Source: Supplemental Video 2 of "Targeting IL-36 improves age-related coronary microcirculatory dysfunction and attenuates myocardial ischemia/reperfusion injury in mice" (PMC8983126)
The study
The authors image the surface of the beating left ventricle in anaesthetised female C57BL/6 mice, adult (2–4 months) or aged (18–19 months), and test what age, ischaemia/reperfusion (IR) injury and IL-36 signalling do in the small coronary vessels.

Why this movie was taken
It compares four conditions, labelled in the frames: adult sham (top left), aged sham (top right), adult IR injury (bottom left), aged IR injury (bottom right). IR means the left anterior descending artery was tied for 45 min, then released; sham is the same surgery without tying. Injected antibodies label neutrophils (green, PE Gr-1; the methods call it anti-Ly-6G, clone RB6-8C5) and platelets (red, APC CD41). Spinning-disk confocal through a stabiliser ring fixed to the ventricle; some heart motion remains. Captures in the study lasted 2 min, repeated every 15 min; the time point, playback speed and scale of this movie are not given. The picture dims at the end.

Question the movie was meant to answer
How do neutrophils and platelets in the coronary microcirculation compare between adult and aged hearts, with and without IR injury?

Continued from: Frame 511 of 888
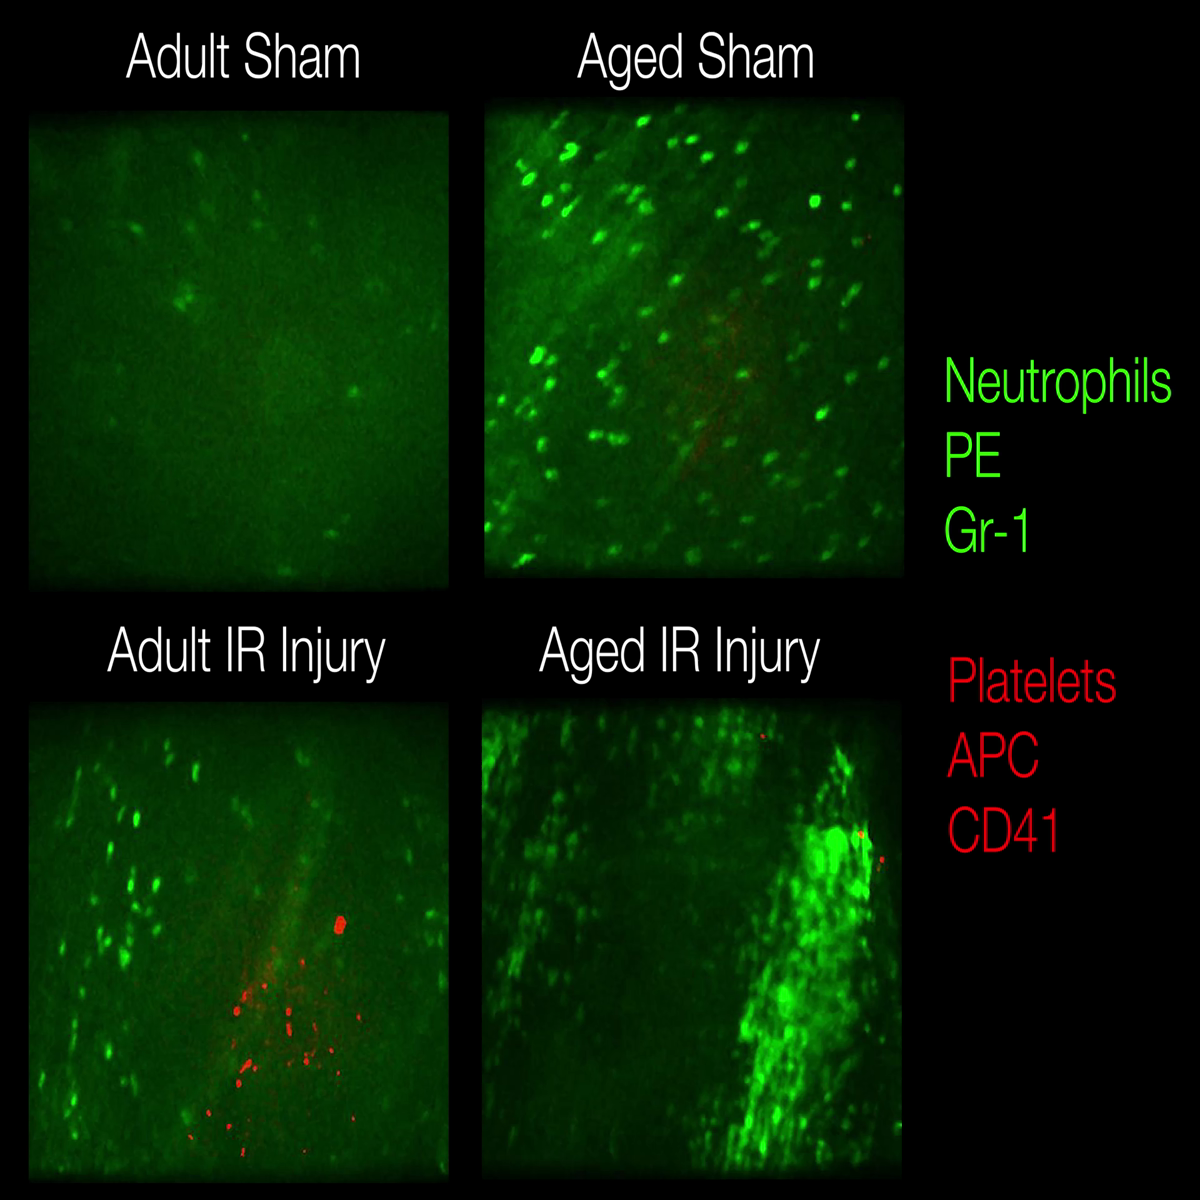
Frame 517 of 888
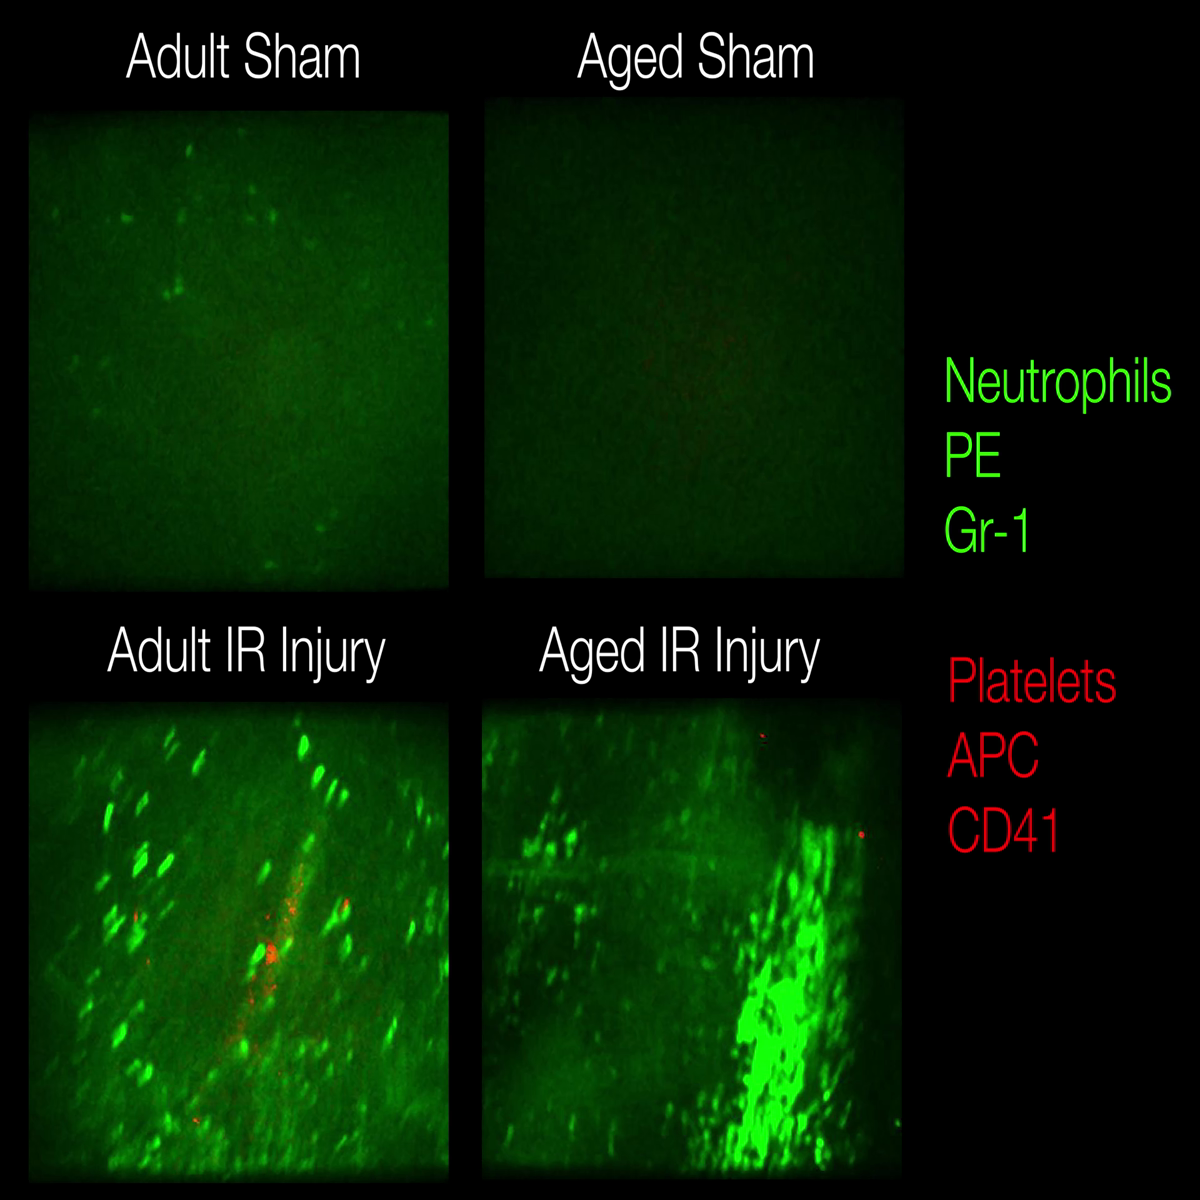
Neutrophils in the aged IR heart alternate between the same views, so retention persists. The crosswise streak returns as the band sharpens mainly in its lower part, as a branch vessel at a fixed level would. Platelets flare beside the band, then within it and the upper group, and vanish. The fixed platelet pair holds its place near the upper group. Throughout the movie so far its two spots have shifted together by small amounts, as spots in moving tissue would, so they are probably lodged platelets rather than a detector defect.

In the adult IR heart dozens of neutrophils flank the platelet track, but these views belong to the restarted recording, so they show the same retained cells rather than new ones. Thin parallel Gr-1-positive rows at the track's lower end, with compact cells higher up, suggest neighbouring capillaries, though local motion could stretch them. CD41-positive platelets go from scattered spots to a line on the track, which may be wall deposits or platelets inside one vessel. The bright platelet spot again abuts a neutrophil.

Aged sham neutrophils disappear with their background, so focus was lost, not cells. The adult sham, also repeating, keeps its close group at the same site.

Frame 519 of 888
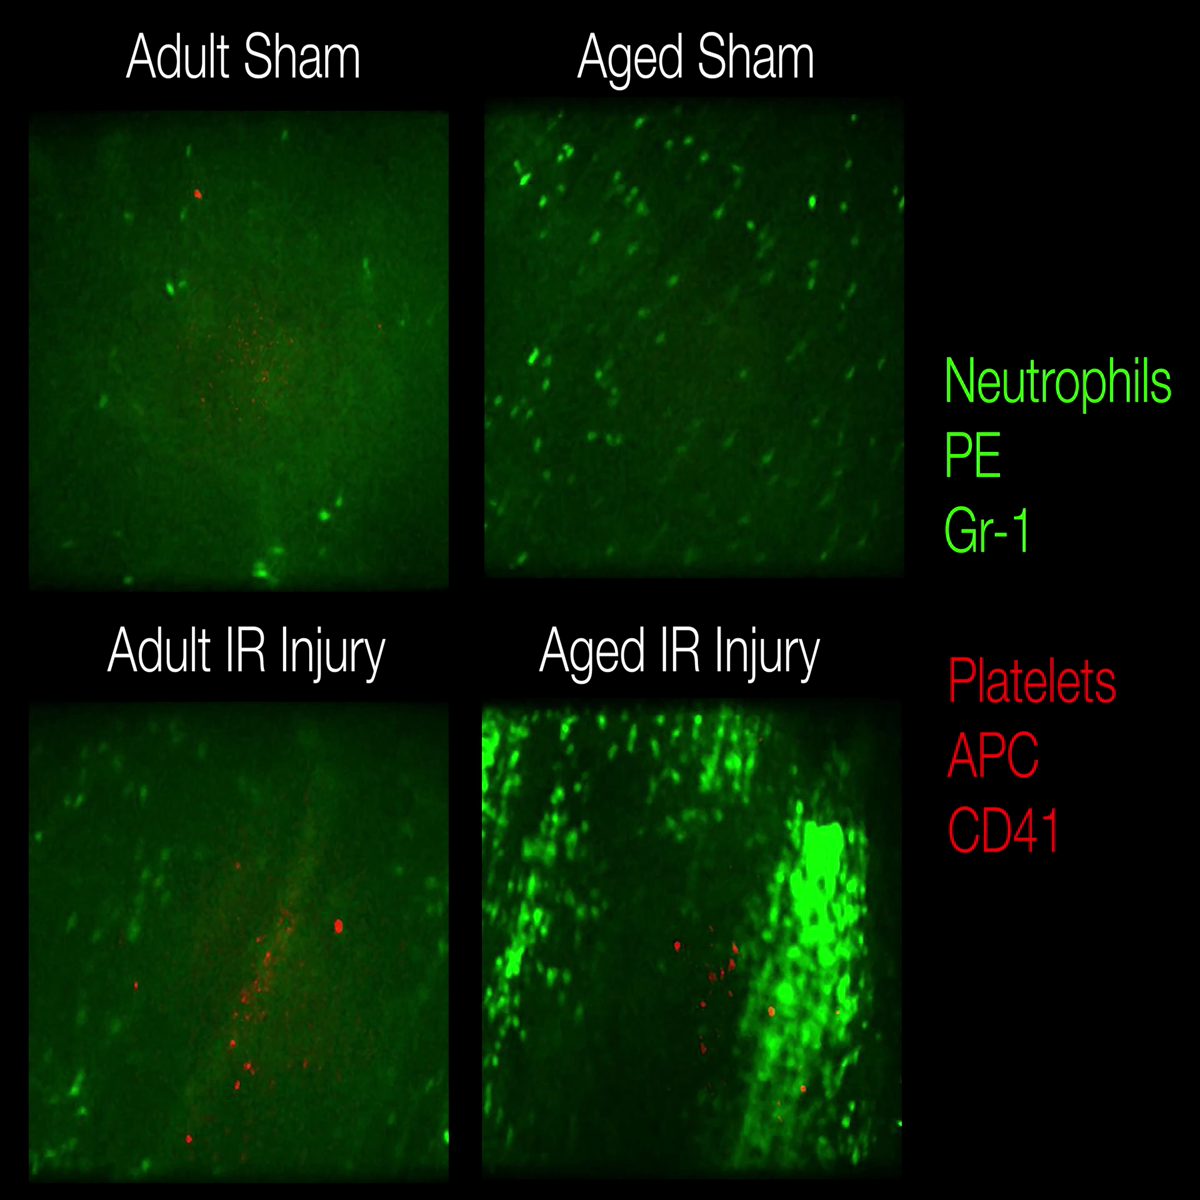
Neutrophils in the aged IR heart stay lodged while the beat brings the other familiar plane into view: the opposite and upper groups return together, and the band is again most tightly packed at its upper end. So many cells could not lodge within two frames. CD41-positive platelets reappear beside the band in their earlier arrangement, with two brighter spots over neutrophils inside it, supporting retained small aggregates. The fixed pair has almost vanished, which a constantly bright detector defect would not do.

In the adult IR heart, most neutrophils drop out as platelets resolve into discrete spots along and below the track, probably small deposits. This pairing was already shown near the start of the movie, so it adds no evidence about binding between the bright platelet spot and its neutrophil.

Aged sham neutrophils return in their dozens, confirming that their absence was lost focus. The adult sham's close group persists among fewer cells. Its bright platelet spot near an upper neutrophil lies where such a spot showed several times earlier in the movie, so it is probably a single lodged platelet or tiny aggregate; the fine central specks may be background.

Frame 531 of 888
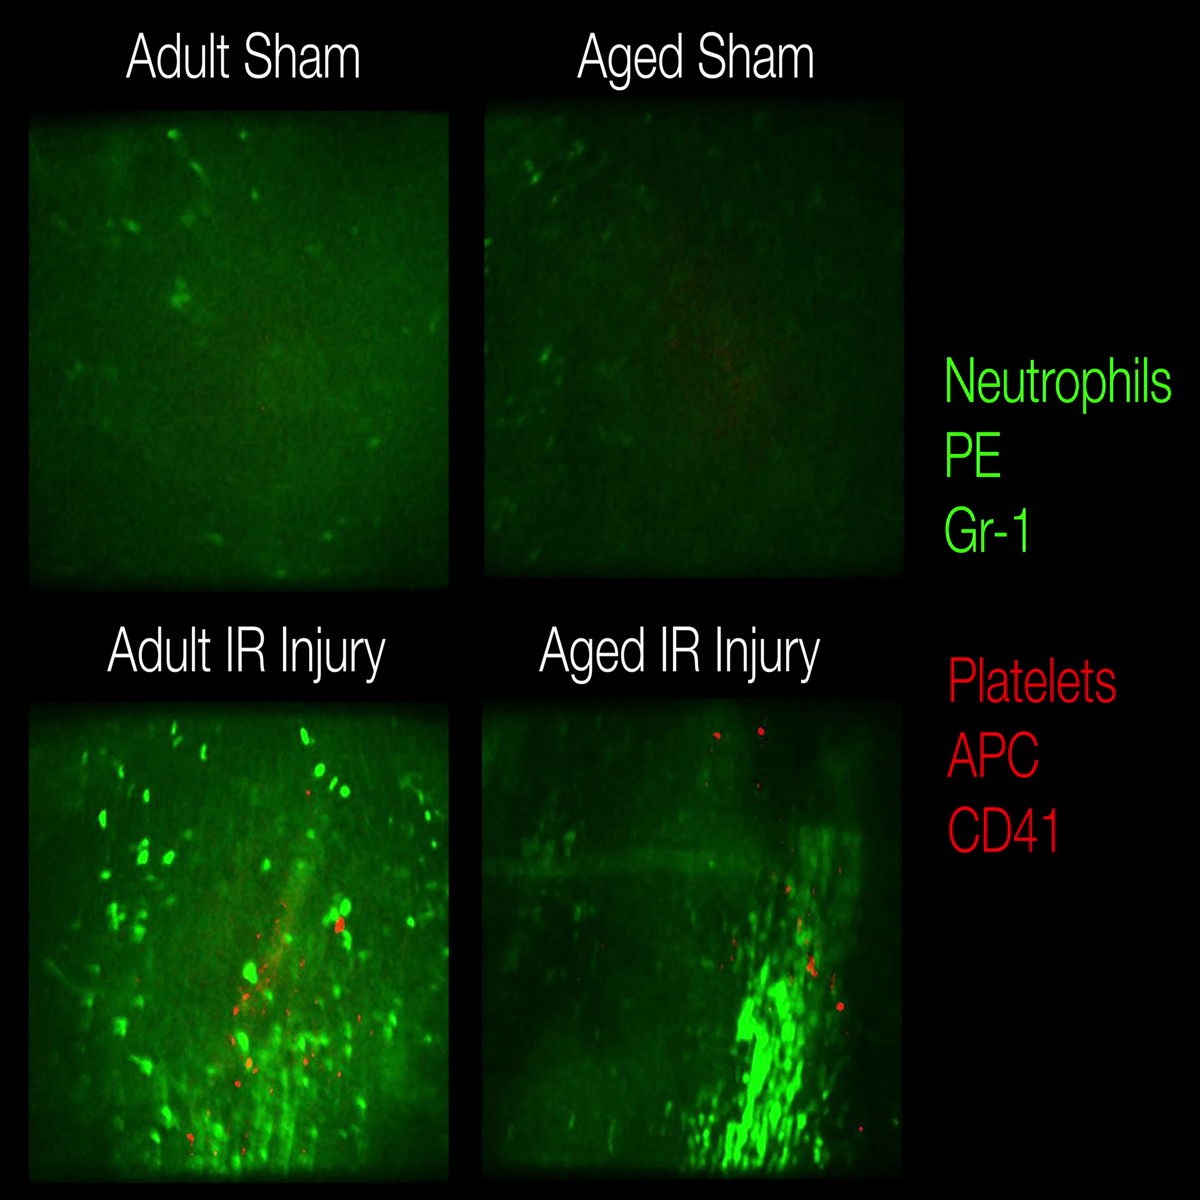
Neutrophils in the aged IR heart remain lodged as motion brings their familiar dense view back repeatedly. The opposite group and the band's upper part then fade together, leaving the lower band sharp, so this is a change of focus rather than clearance. The faint crosswise streak returns at that moment, favouring a real branch vessel at another level, though its flow cannot be seen. CD41-positive platelets also appear along the band's outer upper edge, probably existing deposits brought into view. The fixed pair by the upper neutrophil group recurs in different neutrophil views, as lodged platelets would.

In the adult IR heart, dozens of neutrophils vanish and return in place, repeating the views from around frames 177–189. The bright platelet spot alternately overlaps, abuts and lacks its neutrophil: two retained neighbours whose binding is unproven.

Adult sham neutrophils briefly become numerous while the aged heart's dim, then the aged heart's show on one side and later the other: tilting focus, not traffic. The adult's upper platelet spot drops from view, but it has come and gone at that one site since early in the movie, so its absence does not count against lodging.

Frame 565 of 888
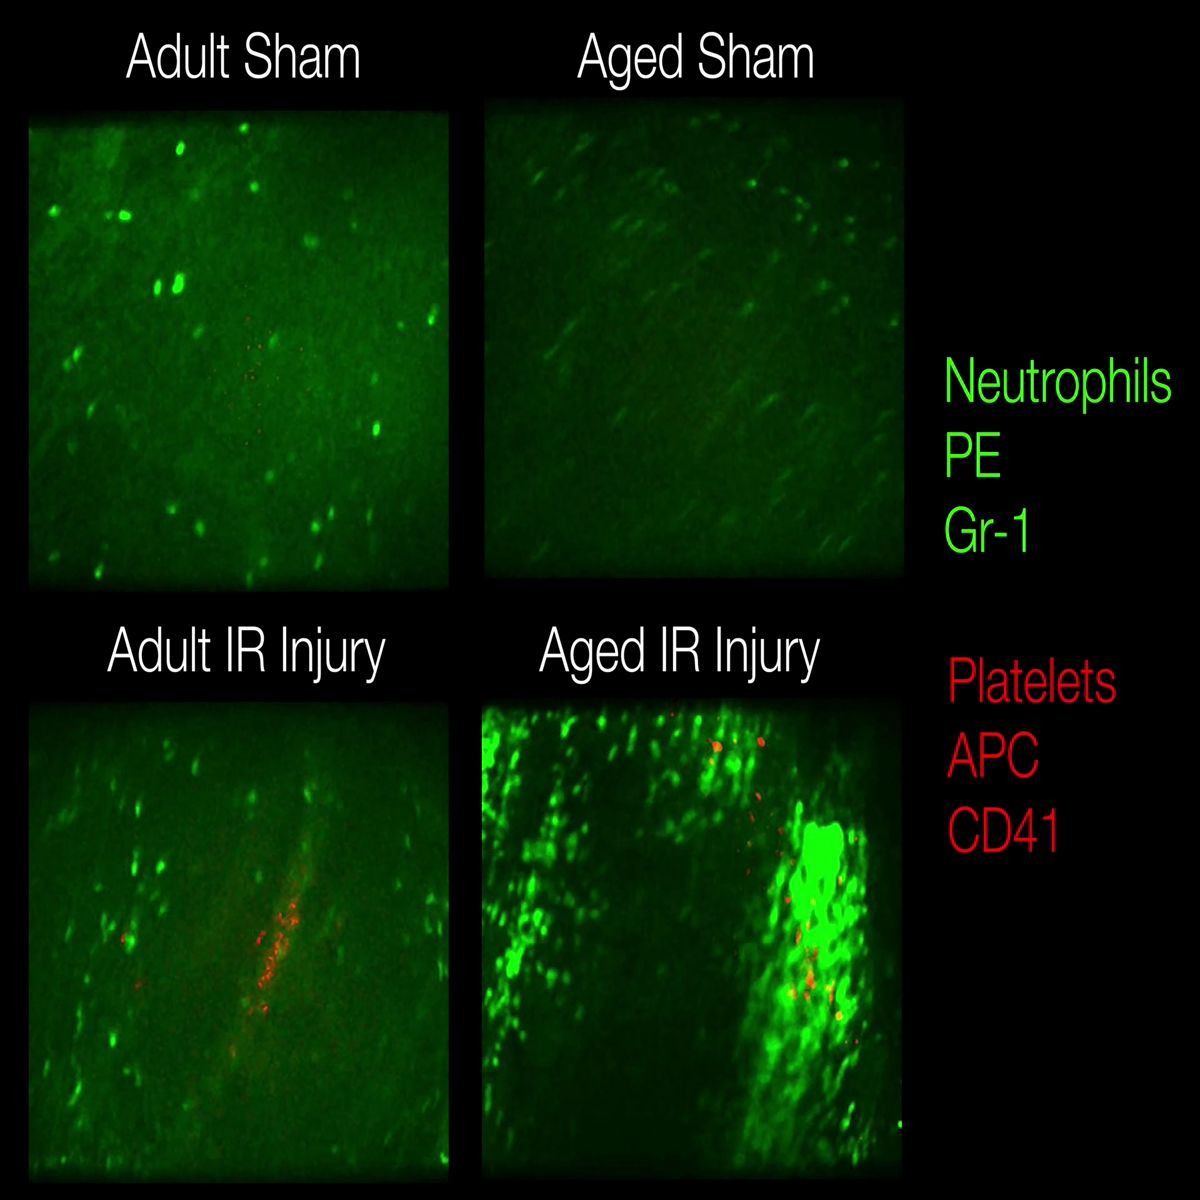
Platelets in the aged IR heart are retained with the tissue, but their overlap with neutrophils is poor evidence of mixed aggregates. CD41-positive spots around the upper group and band disappear almost completely while the dense neutrophil view persists, then return in nearly their former constellation, shifted slightly together, over a different neutrophil view. A shared shift argues against a detector defect; the mismatch suggests the two labels sample different moments of the heartbeat. The neutrophils stay lodged, alternating between familiar views.

In the adult IR heart, most neutrophils and the bright platelet spot leave view as platelets resolve into a dense row along the track, probably platelets in or on one vessel. This repeats the view near frame 221 and is not a new event.

Adult sham neutrophils nearly vanish, then about three dozen return; the close group resolves into a few neighbouring cells at its old site. A group at the lower edge comes and goes. These too are repeats. Aged sham neutrophils return in dozens, up to about 90, before dimming into parallel streaks, consistent with capillary alignment or motion. At its sharpest the aged heart therefore still exceeds the adult, even though this final frame favours the adult.

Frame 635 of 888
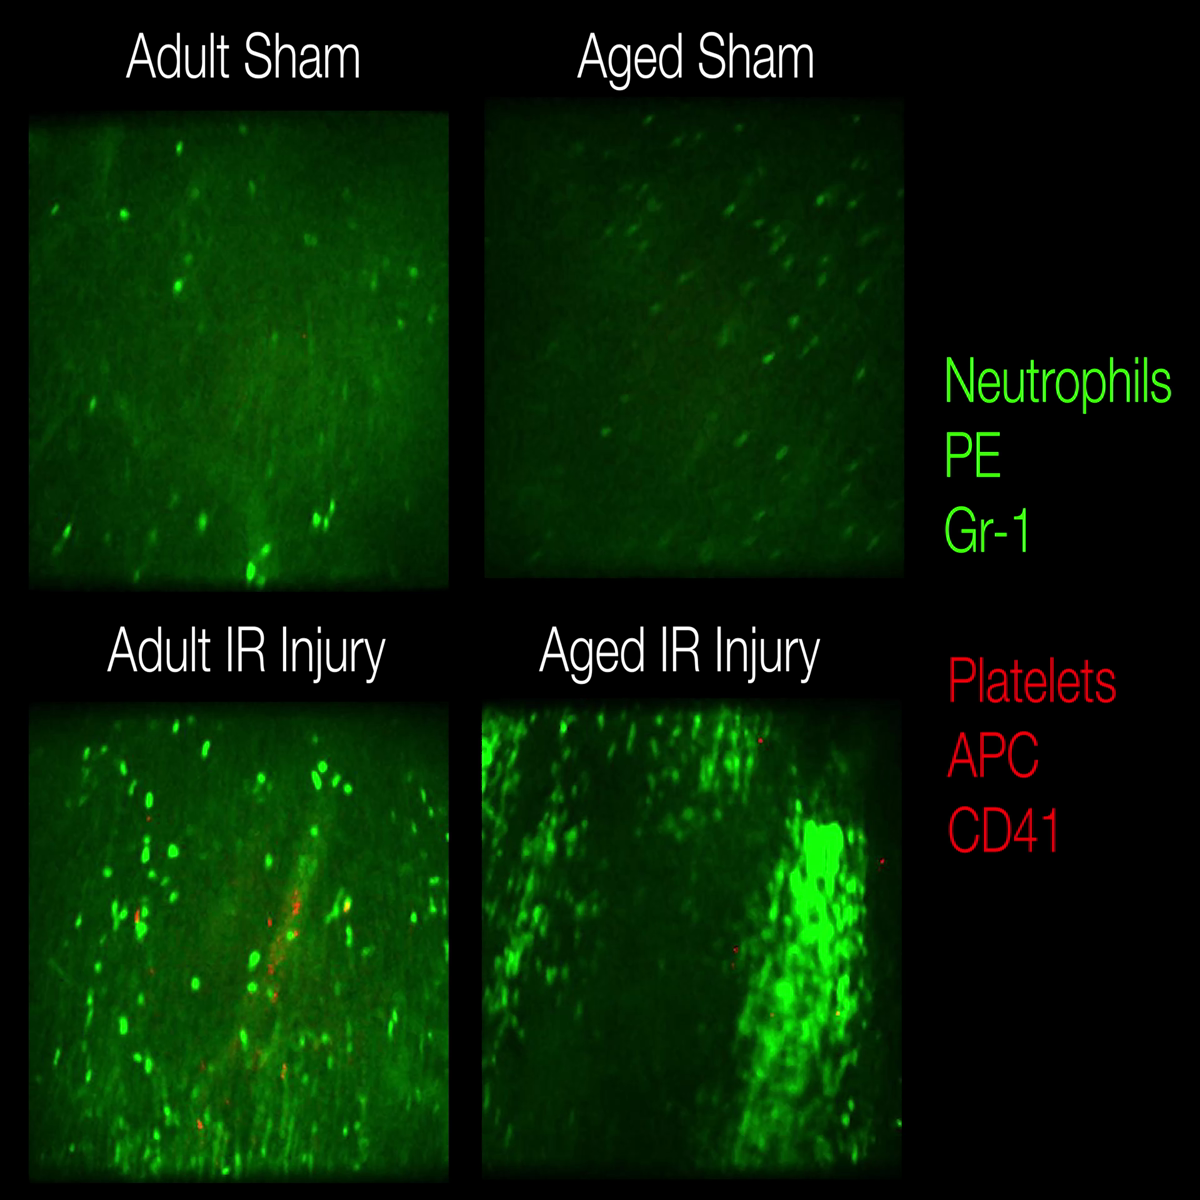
Neutrophils in the aged IR heart stay lodged throughout: the band and the smaller groups hold their arrangement, shifting only slightly as the ventricle moves. CD41-positive platelets almost vanish, then spread beside the band while spots also show within it and by the upper group, then nearly vanish again. Seeing these sites together suggests one set of deposits along several vessels. Such rapid, reversible changes argue against clots forming and clearing.

In the adult IR heart, dozens of neutrophils first look slanted, drop out, then return compact and rounded, so much of their elongation is motion. They flank the platelet track in numbers well above either sham, consistent with injury-driven retention. These views repeat frames 221–291, so the returning cells and the bright platelet spot's shifting overlap with a neutrophil add no new evidence; binding remains unproven.

Adult sham neutrophils at the lower edge repeatedly return, as they did in the first showing of the same recording. Its upper platelet spot also recurs at one site, so a single lodged platelet is likely. Aged sham neutrophils are mostly dim, in similar numbers to the adult's except when sharper; a CD41 haze passes briefly, without convincing deposits.

